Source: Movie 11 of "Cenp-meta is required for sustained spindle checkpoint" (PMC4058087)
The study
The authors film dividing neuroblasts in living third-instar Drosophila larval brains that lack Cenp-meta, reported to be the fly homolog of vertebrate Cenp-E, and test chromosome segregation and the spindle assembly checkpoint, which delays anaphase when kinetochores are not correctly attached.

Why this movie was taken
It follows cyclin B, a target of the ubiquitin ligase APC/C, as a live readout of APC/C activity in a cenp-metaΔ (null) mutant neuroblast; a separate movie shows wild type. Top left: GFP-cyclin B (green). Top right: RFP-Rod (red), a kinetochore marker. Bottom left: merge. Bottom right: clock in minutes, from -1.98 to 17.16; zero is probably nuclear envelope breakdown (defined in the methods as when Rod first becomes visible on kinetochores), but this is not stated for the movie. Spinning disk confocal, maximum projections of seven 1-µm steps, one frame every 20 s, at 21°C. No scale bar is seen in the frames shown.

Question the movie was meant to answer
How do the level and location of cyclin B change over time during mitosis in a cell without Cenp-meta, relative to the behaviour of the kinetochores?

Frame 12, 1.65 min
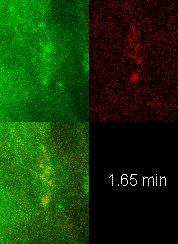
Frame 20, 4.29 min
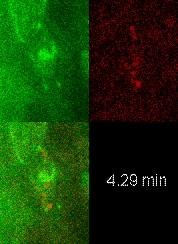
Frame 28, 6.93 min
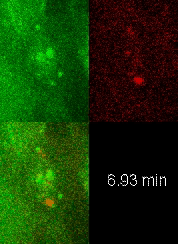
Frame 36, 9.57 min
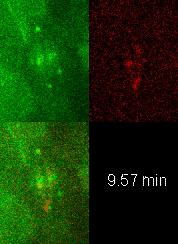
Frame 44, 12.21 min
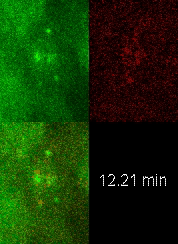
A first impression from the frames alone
A third centrosome-like cyclin B dot loses its signal in the same window as the spindle poles. Seen: a compact dot, separate from the near pole, appears by 1.65 min and is visible on and off until 13.20 min, about as bright as that pole or brighter. It is not evident at 13.86 min, within the window in which the poles lose cyclin B. Its spacing from the pole varies, so it is not rigidly joined to it. Inference: the shared timing suggests it lies in the same cytoplasm and obeys the same APC/C, so it could be a supernumerary or detached centrosome or centriole, or a cyclin B-rich particle. A centrosome in a neighbouring cell would not be expected to lose cyclin B at that moment. An extra centrosome could also create attachment errors, confounding the blame on Cenp-meta. It dims earlier too, from 10.56 to 11.88 min, so focus is a real concern.

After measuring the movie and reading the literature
Extra cyclin B dot beside a fly spindle
In the one mutant cell filmed for cyclin B, a real third cyclin B dot sits about 2 µm from a spindle pole, but the movie cannot tell whether it belongs to that cell, and its fading does not prove that it was destroyed together with the poles.

The tests that would settle this, z-slices with membrane and centriole labels, cannot be run here, and my own test for a focus change did not support one. The claim is therefore narrow: one dot in one mutant cell (1 of 1 cyclin B movies), owner unknown.

Seen. The dot is above noise in 27 of 27 frames from 1.65 to 10.23 min, as bright as the far pole, free of Rod, and 11 to 18 px from the near pole. The first reader's timing needs correction at both ends. A faint spot is already present before nuclear envelope breakdown, as well as two clear prophase centrosomes, so shedding from the near pole during mitosis is unlikely. The dot is also lost twice. At 10.56 min it drops to noise in one 20 s step while the far pole stays bright, and a dot later returns; APC/C destruction would not be expected to do that, if the two are the same object. The last loss, at 13.53 min, does fall while the far pole is fading.

Owner. Two lines of evidence disagree. In the one wild-type cell a similar third dot near the spindle outlasts the cell's cyclin B, so neighbouring centrosomes commonly enter these projections. But the mutant dot's surroundings empty like those of the true poles (0.73, against 0.73 and 0.74), more than this cell's own edge (median 0.82), and unlike the wild-type neighbour dot (0.97). So in projection it lies within the dividing cell: inside, above or below. This favours the first reader and I cannot explain it away except by overlap in z.

Against my reading. If focus drift removed the dot, neighbouring tissue should change as well. It does not at frame 39, and at frame 48 it does in only one of three regions. A weak late spot that might have shown survival is equalled by 6.2% of matched windows. Movement of the dot itself in z remains possible but unseen.

Judgement (inferred): neighbouring centrosome about 50%, extra centrosome in the cell about 25%, cyclin B particle about 15%. The shared-destruction claim is neither shown nor excluded.

Literature. The paper never mentions the dot, but Fig. 4B-a appears to show it unlabelled, more visibly than the near pole, which lies partly under the lettering. Cyclin B at neuroblast centrosomes before mitosis is known (PMC4660220). CENP-E loss disturbs pole material in human cells (PMC7979751, PMC11693568), but nothing here ties this dot to loss of Cenp-meta, or to the attachment errors. What is left as new is one uncommented dot.

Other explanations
1. Extra or detached centrosome/centriole in the same neuroblast, about 25% (inferred). For: footprint and ring ratio; brightening around NEB; 11-18 px from the near pole throughout; final loss inside the pole-loss window. Against: no Rod and no visible spindle arm; first loss not shared by the far pole. No centriole marker, so untested. The paper's silence on centrosome number is not evidence against it.
2. Cyclin B-rich particle in the same cell, about 15%. For: same footprint, no Rod, free movement. Against: looks like the centrosomes in size and brightness; no second one seen.
3. Other (near-pole fragment, two objects taken for one), about 7%. A spot separate from the near pole before NEB speaks against a fragment; the gap in frames 39-43 leaves two objects possible.
4. Noise or display artefact, under 3%: 27 of 27 frames above noise, no duplicated frames.
On timing alone: shared APC/C destruction is neither shown nor excluded; focus or movement in z fits the first loss but was not confirmed by the texture test.

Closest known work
PMC4058087 (source, opened): the dot is in Movie 11 and apparently in Fig. 4B-a, without comment.
PMC4660220 (opened, passages): nearest biology. Cyclin B-GFP accumulates at the centrosome and nucleus of wild-type neuroblasts before mitosis. Same: cyclin B marks centrosomes before mitosis, so a cyclin B dot need not be in a mitotic cell. Differs: aurA mutants; no third dot in the passages read.
PMC7979751 (opened, passages): CENP-E loss in human RPE-1 cells fragments pericentriolar material (55%) without a significant rise in separated centrioles. Differs: human; here a spot precedes NEB.
PMC11693568 (opened, passages): CENP-E inhibition or deletion in HeLa gives multipolar spindles and more gamma-tubulin dots. Differs: here the spindle looks bipolar.
PMC1885955 (not opened, abstract opening only): centriole overduplication by overexpression in flies.
Left as new: only an uncommented third dot in one cell, of unknown owner. 8 searches found no report of extra centrosomes in cenp-meta neuroblasts, in the openly licensed literature only.

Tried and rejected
Focus test by neighbouring texture: the first version used self-including references; the pairwise version gave the highest score at frame 48; split into three regions it failed at frame 39 and held at 48 in one of three. Withdrawn as support.
Late spot as proof of a surviving neighbour: rejected, 6.2% of matched windows equal it.
Step correlation of motion (dot/near pole x 0.52, y -0.04; dot/far pole x -0.39, y 0.52; near/far x -0.38, y -0.17): uninformative.
Intensity correlation dot/near pole: 0.55 over frames 12-47 but 0.01 over 12-38, so driven by late dimming; 0.43 over frames 39-47, n = 9.
My first draft gave the wild-type third dot as 38-60 in frames 20-24; the tracked values are 26-50. It is itself variable.
Frame 6 of the wild-type movie has a blank green channel.

